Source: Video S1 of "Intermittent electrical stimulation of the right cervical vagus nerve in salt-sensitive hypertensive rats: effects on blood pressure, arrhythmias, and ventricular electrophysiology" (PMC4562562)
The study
The authors make Dahl salt-sensitive rats hypertensive with an 8% NaCl diet, give some of them intermittent right cervical vagus nerve stimulation (VNS) for 4 weeks and others a nonfunctional stimulator (sham), then remove the hearts and map their electrical activity optically.

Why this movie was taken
It is the VNS-treated example of a pair of phase movies (the other is sham), recorded during a spontaneous or pacing-induced ventricular arrhythmia. The perfused heart is stained with the voltage dye di-4-ANEPPS and its contraction is stopped with blebbistatin. Colours should show the phase of the electrical cycle at each point of the epicardial surface; no colour key is given. Single panel, no labels; which ventricle is shown is not stated. The cameras ran at 1000 frames per second over 12 × 12 mm (80 × 80 pixels, about 0.15 mm per pixel). Many frames in the file are repeats, so the real time per frame is uncertain.

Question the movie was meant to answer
How does electrical activity travel over the ventricular surface during the arrhythmia, and how organised and repeatable is the pattern?

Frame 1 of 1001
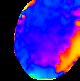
The ventricular myocytes of this perfused rat heart form an electrically coupled sheet. In each cell, sodium influx drives a rapid upstroke, calcium and potassium currents shape repolarisation, and current through gap junctions excites the next cells. Normally the Purkinje network activates the ventricles almost together, and refractoriness stops the wave from turning back. Hypertensive hypertrophy and fibrosis can slow conduction and make recovery uneven, favouring re-entry. This heart had four weeks of vagal stimulation, but the nerve is no longer acting on it, so the recording probes any lasting remodelling. Di-4-ANEPPS reports membrane voltage, and blebbistatin uncouples contraction so that motion does not mimic it.

At this instant, most of the surface occupies a fairly narrow range of phase, while a broad, continuous band of myocardium along one flank sits about a quarter of a cycle away. Tissue near the tapered end, probably the apex, differs again. Such large coherent territories suggest organised activity rather than many small wavelets. The band's inner border looks abrupt only because the cyclic phase scale restarts there: along most of it the cells on either side differ by about 0.02–0.05 of a cycle. It is therefore a gentle gradient of timing, not a wavefront, and one frame cannot show its direction or whether a wave re-enters. The isolated spots at the rim may be weak-signal phase errors.

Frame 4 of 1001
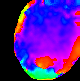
The ventricular myocytes are no longer moving through their cycle as one block: a patch just above the probable apex has separated in phase from the broad middle region. It first appears as a small island within tissue that is itself drifting slowly, then enlarges until it abuts the apical cells. Local excitation, or a wave breaking through from deeper muscle, could produce this, but uneven recovery is also possible.

Where the island meets the apical tissue, very different phases lie side by side and seem to converge at the ends of the contact. These are candidate phase singularities, though no rotation is visible yet. The apex and flank shift through the scale opposite to the middle region, which one steadily travelling wave should not do; weak signals or start-of-record phase errors may contribute.

The flank band recedes toward the edge as its cells cross the point where the cyclic scale restarts, which is only a small phase step.

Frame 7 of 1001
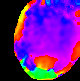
The cells on the two sides of the island–apex border are converging in phase. In frame 4 they met across an abrupt jump. Now the apical myocytes have moved on through the scale by roughly a tenth of a cycle, while the island has barely changed, and intermediate phases bridge the contact. This weakens the idea of a fixed line of block there, though it does not prove that current is crossing.

The two ends of the contact, about 1.6 mm apart, have become clearer: around each, the myocardium spans the whole cycle, in opposite senses. That is the topology of a paired phase singularity, as in figure-of-eight re-entry. Neither end visibly rotates, however. A rotor should carry all surrounding tissue the same way through the cycle, whereas the apex still runs opposite to the island, so start-of-record phase error remains plausible.

The broad middle drifts on almost together, while the flank band retreats and splits, probably as its cells cross a small phase boundary.

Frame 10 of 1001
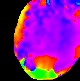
The candidate re-entry site is coming apart without completing a turn. At one end of the island–apex contact, the wedge of cells that bridged the two regions through the opposite part of the cycle has disappeared, and apex now grades directly into island. A phase singularity cannot simply vanish in continuous muscle. This one probably annihilated with an opposite partner at the wedge's far end, roughly 1 mm away. It happened in a single step, and the map then held, consistent with repeated frames.

At the other end of the contact the phases still converge, but they stay in place and do not rotate. This weakens the figure-of-eight reading in my last note: these were probably short-lived or processing-generated singularities, not anchored rotors.

The broad middle myocardium keeps drifting nearly together, and lagging cells near the lower flank are catching up with it. The apical cells still shift the opposite way. No wavefront sweeps the ventricle here.

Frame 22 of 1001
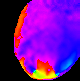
The ventricular myocytes are beginning to move through their cycle together, led by the lower flank beside the apex. Muscle there shifts first and furthest, forming a coherent patch a few millimetres long whose phase grades smoothly into the middle region. This could be a new wave entering from beyond the imaged edge or from deeper muscle, or cells recovering early. The phase gradient alone cannot tell these apart.

The apex, the opposite flank and the island now shift in the same direction as the leading patch. The island has therefore reversed and is shrinking as its upper cells rejoin the middle. Healthy tissue does not run its cycle backward, so the island's earlier advance, which I offered as possible local excitation, was more likely start-of-record phase error.

At the island–apex contact, the lost convergence has re-formed beside the leading flank, while the other end persists. Neither rotates, so sustained re-entry is still not shown.

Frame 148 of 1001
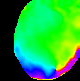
The ventricular muscle is now carrying a re-entrant wave around a pivot beside the apex. Each stage of the cycle passes from the lower flank across the middle to the opposite flank, then through the apical cells and back into the lower flank. One circuit takes about 88 file frames, so this interval spans nearly one and a half turns, and the second pass closely repeats the first. The real period stays uncertain because of repeated frames.

The pivot, where all phases meet, wanders about 1 mm, while the second convergence is no longer evident. This corrects my earlier reading: the flank-side singularity is a persistent rotor, although the first frames may still contain phase error.

The broad middle shifts over a small part of the cycle, whereas phases crowd tightly around the apex. Conduction is therefore probably slow there, giving cells ahead time to recover. Fibrosis, curved wavefronts or a deeper scroll wave could explain this; the surface map cannot distinguish them.

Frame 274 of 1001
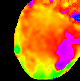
The re-entrant wave completes roughly one more turn with its pivot nearly stationary, then the circuit loses its return path. Each cycle so far has carried the wave from the apical cells into the lower flank, which led the middle by about half a cycle. This time the apex moves on, but the outer lower flank stalls in phase when it should be starting its next cycle. The apex-to-flank wave has probably blocked there, for lack of recovered cells or of current to excite them.

Within about 20 file frames the pivot is gone from the imaged surface. It probably slipped off the nearby apical edge, about 1 mm away, or left the visible epicardium as a deeper scroll wave shifted. The persistent rotor I described was therefore transient.

The middle advances at about its former rate, while an island in the inner lower flank now leads, bordered by lagging cells. This could be uneven recovery or a new breakthrough. Basal phase breaks into patches, probably weak signal, so arrhythmia termination is not yet established.

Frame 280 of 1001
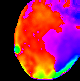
The re-entrant circuit is re-forming beside the apex. The inner lower flank advances ahead of the middle until it is roughly half a cycle from the outer flank cells. The abrupt line between them, which looked like block, then reverses its phase step, first in short stretches and then along its length. Each reversed stretch should create a pair of opposite singularities. One end travels outward along the line to the edge of the field, while the other stays at the island–apex junction, where all phases now meet in the same rotational order as before.

My view that the pivot left the surface therefore needs tempering: its absence lasted only about a third of a turn. The outer flank strip slips backward by about 0.1–0.2 of a cycle, so electrotonic mixing, weak signal or phase processing may contribute, and a full turn is still needed. In fibrillating rat hearts, wave ends attached to a line of block can appear as spurious rotational drivers in phase maps (PMC13705599).

The flank, including its basal part, leads the middle. The leading phase spreads about 2–3 mm inward, but over such a shallow gradient this is not a conduction speed.

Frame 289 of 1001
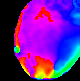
The re-formed re-entrant circuit is holding, and almost all of the ventricular muscle is again moving through its cycle in one direction. The outer flank cells, which had been slipping backward, now advance slowly. Inner flank cells advance faster and close the gap, so the steep phase step that had looked like block relaxes into a smooth slope. This favours coupled cells settling back into one wave over a fixed anatomical barrier.

All phases still meet in the same rotational order at the island–apex junction, and that pivot drifts only about 0.4 mm toward the middle. The tangled phases along the outer flank rim have cleared, consistent with the partner singularity leaving the field. The interval covers only about a tenth of a turn, so a full rotation remains unproven.

The flank continues to lead the middle, while the apical cells and the outer flank strip shift least, by about 0.05 of a cycle, probably reflecting slow conduction or prolonged recovery near the pivot. The shrinking lagging patches mark cells crossing a small phase boundary, not a travelling wavefront.

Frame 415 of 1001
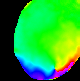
The re-formed circuit persists but not wholly in view: the ventricular muscle completes about one and a half cycles, while the pivot beside the apex is visible for most of them. The lower flank leads, the middle and opposite flank follow, and the apical cells come last before passing the wave back to the flank. Each cycle again takes about 88 file frames, close to the first episode. From its re-formation, however, the pivot lasts only about 0.9 of a turn before it slips off the apical margin, so an uninterrupted visible rotation is still missing.

The pivot meanders about 1.4 mm. It is out of view or at the very margin for roughly 25 file frames, then returns near its starting place and stays. The flank keeps leading meanwhile, so whatever drives it continues beyond the imaged edge or deeper. A functional core, shaped by local recovery, fits this better than a fixed obstacle.

The two passes also differ. The basal flank leads strongly in the first but nearly matches its neighbours in the second, while phases now spread along the outer lower flank, suggesting a longer return path there. The small mismatched patch on the opposite rim comes and goes, so it may be weak signal.

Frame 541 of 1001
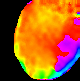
The re-entrant circuit survives another 1.3 turns or so, although the outer flank cells nearly miss a beat. The ventricular muscle keeps its roughly 88-file-frame period. The pivot stays in view throughout, which supplies the uninterrupted rotation missing before; it wanders about 0.8 mm toward the apical margin and back.

On the first pass the flank leads the middle as a broad front, basal part included. As the middle comes round again, the lower strip beside the pivot moves ahead, while outer flank cells farther toward the base stall near their previous phase. Phases converge a second time where these stretches meet, suggesting a transient opposite partner to the pivot. That convergence then shifts baseward along the flank and is lost near the field edge, while the abrupt step relaxes into a smoother slope.

This echoes the earlier stall and recovery, so it was probably not a one-off. Intermittent block in incompletely recovered cells is plausible, though weak rim signal may contribute. A small mismatched basal patch appears, then shrinks, without disrupting the main rotation.

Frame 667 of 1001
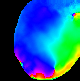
The outer flank cells now drop nearly a full phase cycle, so the surface circuit looks intermittent rather than continuous. The middle myocardium keeps its roughly 88-file-frame period. Partway round, the pivot disappears at the apical margin for about half a cycle while the outer flank hangs near one phase for about 60 file frames. The inner flank nevertheless starts ahead of the middle, passes the stalled strip until the phase step reverses, and the pivot reappears within about 0.5 mm of its old site.

This shows that the circuit is not always closed on the surface: the inner flank begins that cycle with no complete visible return path. Deeper re-entry, a breakthrough or a focal source could supply it, while incompletely recovered outer cells, or weak rim signal, could explain the stall.

Phases also converge at the basal flank, but as a close pair of opposite sense about 0.6 mm apart. Such a pair balances itself, so it is more likely a local phase break in an often noisy area than the pivot's own partner. The pattern is repeatable in the middle and unstable at the flank.

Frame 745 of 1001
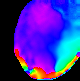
The visible circuit again opens and re-forms within about one cycle, so the intermittent behaviour of the last note is recurring. The pivot slides to the apical margin and is lost while the apical cells still lag far behind. With no complete return path on the surface, the inner flank still enters its next cycle first and the middle follows in order. That regularity favours a hidden source, such as re-entry beyond the apical edge or in deeper muscle, or a repeating breakthrough.

The outer flank lingers near one phase, catches up with the inner flank and moves with it, then within about 10 file frames forms a thin strip about a third of a cycle ahead of it. The strip's inner part surges forward while parts of its rim slip backward to the same phase. So quick and divided a shift may mean weak signal, electrotonic mixing or late excitation. The strip brings back the pivot, about 0.5 mm nearer the margin, and a second convergence at the field edge.

That edge is a plausible place for the pivot's opposite partner, whereas the basal pair of the last interval soon dissolved, as local noise would. Patchy phases at the opposite apical rim are also uncertain.

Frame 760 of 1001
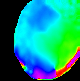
The re-entrant circuit is closed again on the surface, and nearly all the ventricular muscle advances in the same direction, by about a quarter of a cycle. That is more than the sixth or so that 15 file frames of a roughly 88-frame period would give at an even pace. Earlier passes also sped through this stage, so the phase rate varies within each cycle and this is not an acceleration of the rhythm. All phases still meet at the pivot, which shifts about 0.4 mm inward from the apical margin.

The outer flank strip now advances with its neighbours and keeps its lead of about a third of a cycle over the inner flank. It therefore fits into the sequence from apex to outer flank to inner flank to middle, which favours a real return path over noise, though its thin rim remains a weak-signal region.

The second convergence disappears at the field edge within a few file frames, supporting my view that the pivot's partner leaves there. The mixed phases at the opposite apical rim largely smooth out without disturbing the circuit, so they were probably incidental. A patch of basal middle muscle still lags slightly, possibly from slower conduction or uneven recovery.

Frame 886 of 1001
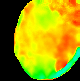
The surface circuit completes roughly one turn, then opens again because the outer flank cells lose step with the inner flank. On the first pass they lead it, and all phases meet at the pivot as it slides to the apical margin and briefly leaves view. On the second they at first move with the inner flank, then race forward by about half a cycle in roughly 10 file frames, until they match the apical cells. Their lead then exceeds half a cycle, which on a cyclic scale is the same as trailing the inner flank by just under half. The pivot and a brief opposite partner farther along the flank are both lost, and apex, outer flank and inner flank now largely grade into one another.

The middle myocardium still repeats every 88 or so file frames, again favouring a driver partly hidden from view. The return path I favoured in my last note therefore seems usable only in some cycles. Intermittent block is possible, but a surge onto the apical timing does not look like simple failure to follow; early excitation from the apical side, electrotonic mixing or weak signal could produce it.

The inner flank is now nearly half a cycle from the outer strip. One tiny spot of mixed phase on the border may be the start of another reversal, but no circuit has re-formed.

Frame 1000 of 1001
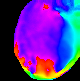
The ventricular arrhythmia continues: the circuit beside the apex closes, opens and begins to close again. The tiny mixed spot in my last note did precede a reversal: the outer flank comes to lead the inner flank and all phases meet at the pivot. That pivot stays within about 1 mm for half a turn. As the apical cells catch up, a convergence of opposite sense moves in from the apical margin and the pivot vanishes with it. The outer flank then lags again, advancing only about a quarter cycle overall while the middle completes about 1.25 cycles.

By the end, the inner flank has overtaken it and the step is reversing from its basal side. Phases converge at the moving end of that reversal, still more than 1 mm along the flank from the old pivot site, so the circuit is not yet closed there. Repeated opening along one line favours persistent local refractoriness or structure plus a partly hidden driver, though weak rim signal could mimic the stall. New convergences at the opposite apical rim and a steep phase step at the base may be end-of-record phase errors.

So the broad sequence is organised and repeatable, but its visible return path is intermittent. This one recording cannot show a vagal effect.

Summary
The ventricular myocytes form an excitable sheet: each depolarised cell drives current through gap junctions into its neighbours, and refractoriness limits where the wave can go next. Here that sheet sustains an arrhythmia to the end of the recording. Times are file frames, because repeated frames obscure real time. The opening phases (1–22) are hard to interpret: most of the surface first runs backward through its cycle, probably start-of-record error. By 148, a wave circulates around a pivot beside the probable apex, passing from the lower flank to the middle, opposite flank and apex, then back to the lower flank. Each turn takes about 88 frames. Near 240 the outer flank stalls and the pivot disappears; it re-forms by 280, slips off the apical margin for about 25 frames near 350–377, then persists past 541, with one near-miss at the flank. From 541 to 1000 the outer flank repeatedly loses step, by stalling or by surging ahead, so the visible circuit opens and closes (closed at 667 and 760, open at 886, not yet re-closed at 1000), while the middle keeps its period.

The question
The movie answers this partly. Activity is organised: large territories pass through the cycle in a consistent order around one main pivot, with no sustained breakup into many wavelets. The middle myocardium is highly repeatable, at 86–93 frames per cycle throughout. The return path through the outer flank is not: frames 148, 289, 415, 541, 667 and 760 show the circuit closed, while 274 and 886 show it open, and the pivot is visible in roughly three quarters of the recording. The pivot meanders about 1–1.4 mm and often slips to the apical margin. The movie cannot establish cycle length in milliseconds, conduction speed, deeper activity or how the arrhythmia starts and ends. The paired sham recording, the other movie of this study, breaks up more, with more simultaneous convergences in its busiest frames, but one heart per group shows no vagal effect.

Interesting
1. The outer flank strip intermittently loses step (240–274, 571–657, 835–886, 900–1000), completing about 9 cycles while the middle completes 11. Its cells may not have recovered when the wave arrives, or may receive too little current; but at 835–845 it surges forward half a cycle, and elsewhere it slips backward, which simple block does not explain. Weak rim signal or mixing with apical voltage could mimic all of this. Low to moderate confidence. Test with raw voltage traces, signal-to-noise maps and local restitution measured by pacing.

2. The middle keeps its period when the surface circuit opens (around 240–274, 350–377, 589–633, 699–735, 851–889 and 945–993). A driver may lie partly out of view, in deeper muscle or beyond the apical edge, or be focal. The regularity is fairly certain; the source is not. Test with panoramic mapping, transmural electrodes and entrainment pacing.

3. The pivot re-forms within about 0.5 mm of its earlier site (667, 745), where phases crowd together. Local fibrosis, fibre geometry, altered gap junctions or prolonged refractoriness could favour it; its wandering argues against a rigid obstacle. In fibrillating rat hearts, wave ends attached to a line of block can register as false rotational drivers (PMC13705599), so some re-formations along the flank line may not be true rotors. Moderately confident. Test by reinducing the arrhythmia, mapping paced conduction and action-potential duration there, then staining for collagen and connexin-43.

